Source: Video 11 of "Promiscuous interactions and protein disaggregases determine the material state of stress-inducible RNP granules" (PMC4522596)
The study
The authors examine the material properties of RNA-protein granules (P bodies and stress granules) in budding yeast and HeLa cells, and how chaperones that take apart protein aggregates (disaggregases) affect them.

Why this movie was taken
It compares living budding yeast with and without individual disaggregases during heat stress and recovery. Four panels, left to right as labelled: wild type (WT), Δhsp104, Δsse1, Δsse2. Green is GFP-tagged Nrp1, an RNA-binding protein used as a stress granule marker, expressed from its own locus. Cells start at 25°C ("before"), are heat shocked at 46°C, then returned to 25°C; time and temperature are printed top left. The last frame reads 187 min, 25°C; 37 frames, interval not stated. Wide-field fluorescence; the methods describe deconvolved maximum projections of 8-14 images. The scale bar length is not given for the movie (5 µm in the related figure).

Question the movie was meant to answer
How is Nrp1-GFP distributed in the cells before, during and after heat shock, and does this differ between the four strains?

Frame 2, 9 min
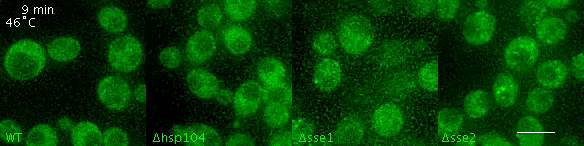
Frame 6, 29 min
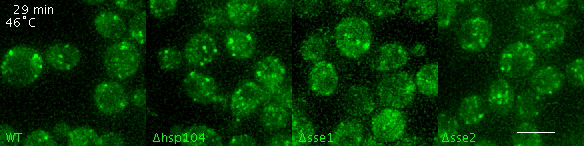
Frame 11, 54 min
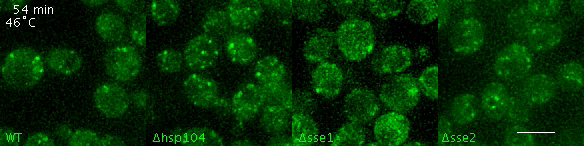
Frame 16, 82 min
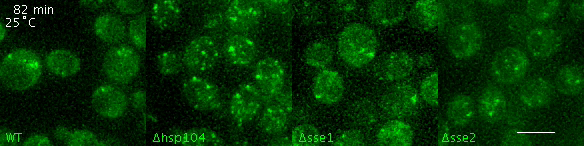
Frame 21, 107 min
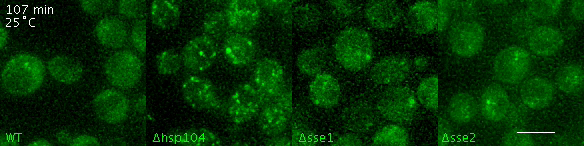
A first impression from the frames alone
The first cells or sites to condense Nrp1 appear to be the last to clear it, across strains. In Δsse1, the edge focus already present at 9 min is still found at the same cell-relative site at 167-172 min. In Δsse2, the cell with distinct foci at 9 min is also the last in its field to hold granules (about 142 min). In WT, the large cell has foci at 14 min and clears last (about 107-112 min), while right-hand neighbours that form foci slightly later fade by about 77-92 min. The notes describe onset and clearance separately and do not link them. This could mean that granule age, or a cell's proteostasis state (cell age, growth state, Hsp70/Hsp104 level), sets both thresholds: older granules may harden or collect more misfolded clients. A simpler reading is that larger or better-focused cells show foci for longer at both ends. Few cells support it, so it is a correlation to test.

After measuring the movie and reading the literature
Early-clumping yeast cells may clear granules somewhat later
In one heat-shock movie, yeast cells that show protein granules slightly earlier tend to lose them later (24 of 35 same-strain pairs), but no more strongly than expected if some cells simply have more contrasted granules, and too few cells clear to decide.

Heating budding yeast to 46°C gathers the RNA-binding protein Nrp1 into granules that dissolve after return to 25°C. The first reader proposed that the first cells or sites to form granules are the last to lose them, through granule age or a cell state.

What speaks against it comes first. Six of seven Δhsp104 cells never clear, so only 16 cells in three strains can test the idea. Among them 24 of 35 same-strain pairs agree and 11 disagree; onset versus clearance is r=-0.53, p=0.056, and falls to -0.31, p=0.28, when each cell is scaled to its own maximum. No other movie repeats it significantly.

The named examples are partly right. The Δsse2 cell is first (8 min) and last (132 min) in its field. In WT the large cell clears last (107 min), but the equally early oval cell clears at 92 and two later-starting neighbours at 97 and 102. In Δsse1 a focus at 9 min has a counterpart near the same place at 167-172 min, flickering between, yet two other cells outlast that cell, and part of the field is blurred at 9 min.

Including Δhsp104, the link is -0.49, p=0.03, and 14 min contrast goes with late contrast (0.61, p=0.006). A simulation in which cells share a time course and differ only in granule contrast gives links as strong as observed: -0.54 in 16 cells and -0.51 in 23. That is why a detection-threshold effect is my leading reading.

It is not a full account. The simulation expects early contrast to follow plateau contrast (0.67, range 0.33-0.89); the 16 cells give 0.24. With plateau removed, early contrast still goes with late contrast (0.52, p=0.074; 10-13% of simulations reach it). I therefore lower the threshold reading to about 60% and leave a cell-state effect open at about 15-20%.

At single granules, sites often persist, but intensity at 9-14 min predicts survival no better than at 49-54 min (0.49 and 0.54, 226 foci). Granule age is not favoured, though not tested by varying heat duration. Focus is not excluded, because edge sharpness is a poor measure in projections.

Seen: a weak association in one movie. Untested: its cause. The paper links more assembly with slower clearance between strains (Fig 5E), not between sister cells, and my title/abstract searches found no paper that does. Deciding it needs many calibrated cells, amplitude-normalised times, and a chaperone or age marker.

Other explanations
1. Granule age or hardening. For: Δsse1 edge site seen at 9 and 167-172 min; early intensity beats 29-34 min intensity after removing amplitude (0.30 vs 0.13). Against: 49-54 min intensity does as well or better (0.54 vs 0.49; 0.35 vs 0.30); onset differs by about 10 min in a 60 min shock. Test needed: varied heat duration, individually followed granules; cannot be run here. About 10%.

2. Cell state (chaperone level, age, growth) setting both thresholds. For: leftover early-late link after plateau removal; early contrast not just plateau amplitude; genotype shifts both assembly and clearance (Fig 5E). Against: leftover link within or near null range; mean Nrp1 signal not related to onset or clearance in 23 cells (0.21, 0.28; clearance 0.47, p=0.086 in 16). Test needed: a chaperone or age marker; absent. About 20%.

3. Focus or size. Radius versus late contrast 0.22, p=0.34 (23 cells). Edge sharpness does not go with early (-0.25) or late contrast (0.03), but it missed the visible 9 min Δsse1 blur, so focus is not excluded. About 10% as main cause.

4. Chance. With p=0.056 and 11 of 35 pairs opposed, no association at all remains possible. Counterexample: a Δsse2 cell joint highest at 14 min (0.68) clears second earliest (92 min).

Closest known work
Nearest opened: PMC4522596 (source), Fig 5E: strains with more assembly clear more slowly. Left as new: only the within-strain, cell-by-cell link, which is not established here.
PMC4536325 (passages opened): limiting Hsp70 leaves persistent, enlarged yeast granules with similar induction, coupling clearance to proteostasis. Differs: azide, percent of cells, no onset times.
PMC5014549 (passages opened): early stable cores, stepwise disassembly; core size unchanged over 15-120 min in arsenite-treated U-2 OS cells. Differs: no test of whether first-formed granules last longest.
PMC5440654 (passages opened): Hsp110 needed for Hsp104-dependent disaggregation; population fractions.
PMC8153170 (passages opened): yeast heat granules; no such correlation in passages read.
PMC6688984 (abstract only): Sky1 needed for disassembly.
No paper testing onset against clearance per cell appeared in 8 title/abstract searches (counting one per call: seven; full text not searched).

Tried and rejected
- Fixed-threshold onset-clearance link as proof of linked biology: the amplitude null gives as much.
- Amplitude null as a complete account: fails on early-plateau (0.24 vs 0.67 [0.33,0.89]), so likelihood was lowered.
- Early-late 0.81: shared baseline subtraction, corrected to 0.61.
- Δhsp104 in the clearance test: 6 of 7 cells censored; 16-cell results now lead.
- Pixel correlation with rotated nulls: early-late exceeds the 95% level in 13 of 23 cells, so sites often persist, but mid-heat foci predict late foci as well.
- Skewness: noisy and high before heat.
- Edge sharpness: no relation, but misses visible blur.
- Negative control: 14 min versus 172-187 min contrast in WT+Δsse2 is -0.17, p=0.63; in all 23 cells 0.31, p=0.20.
- Movie 12 WT: values jump, not used.

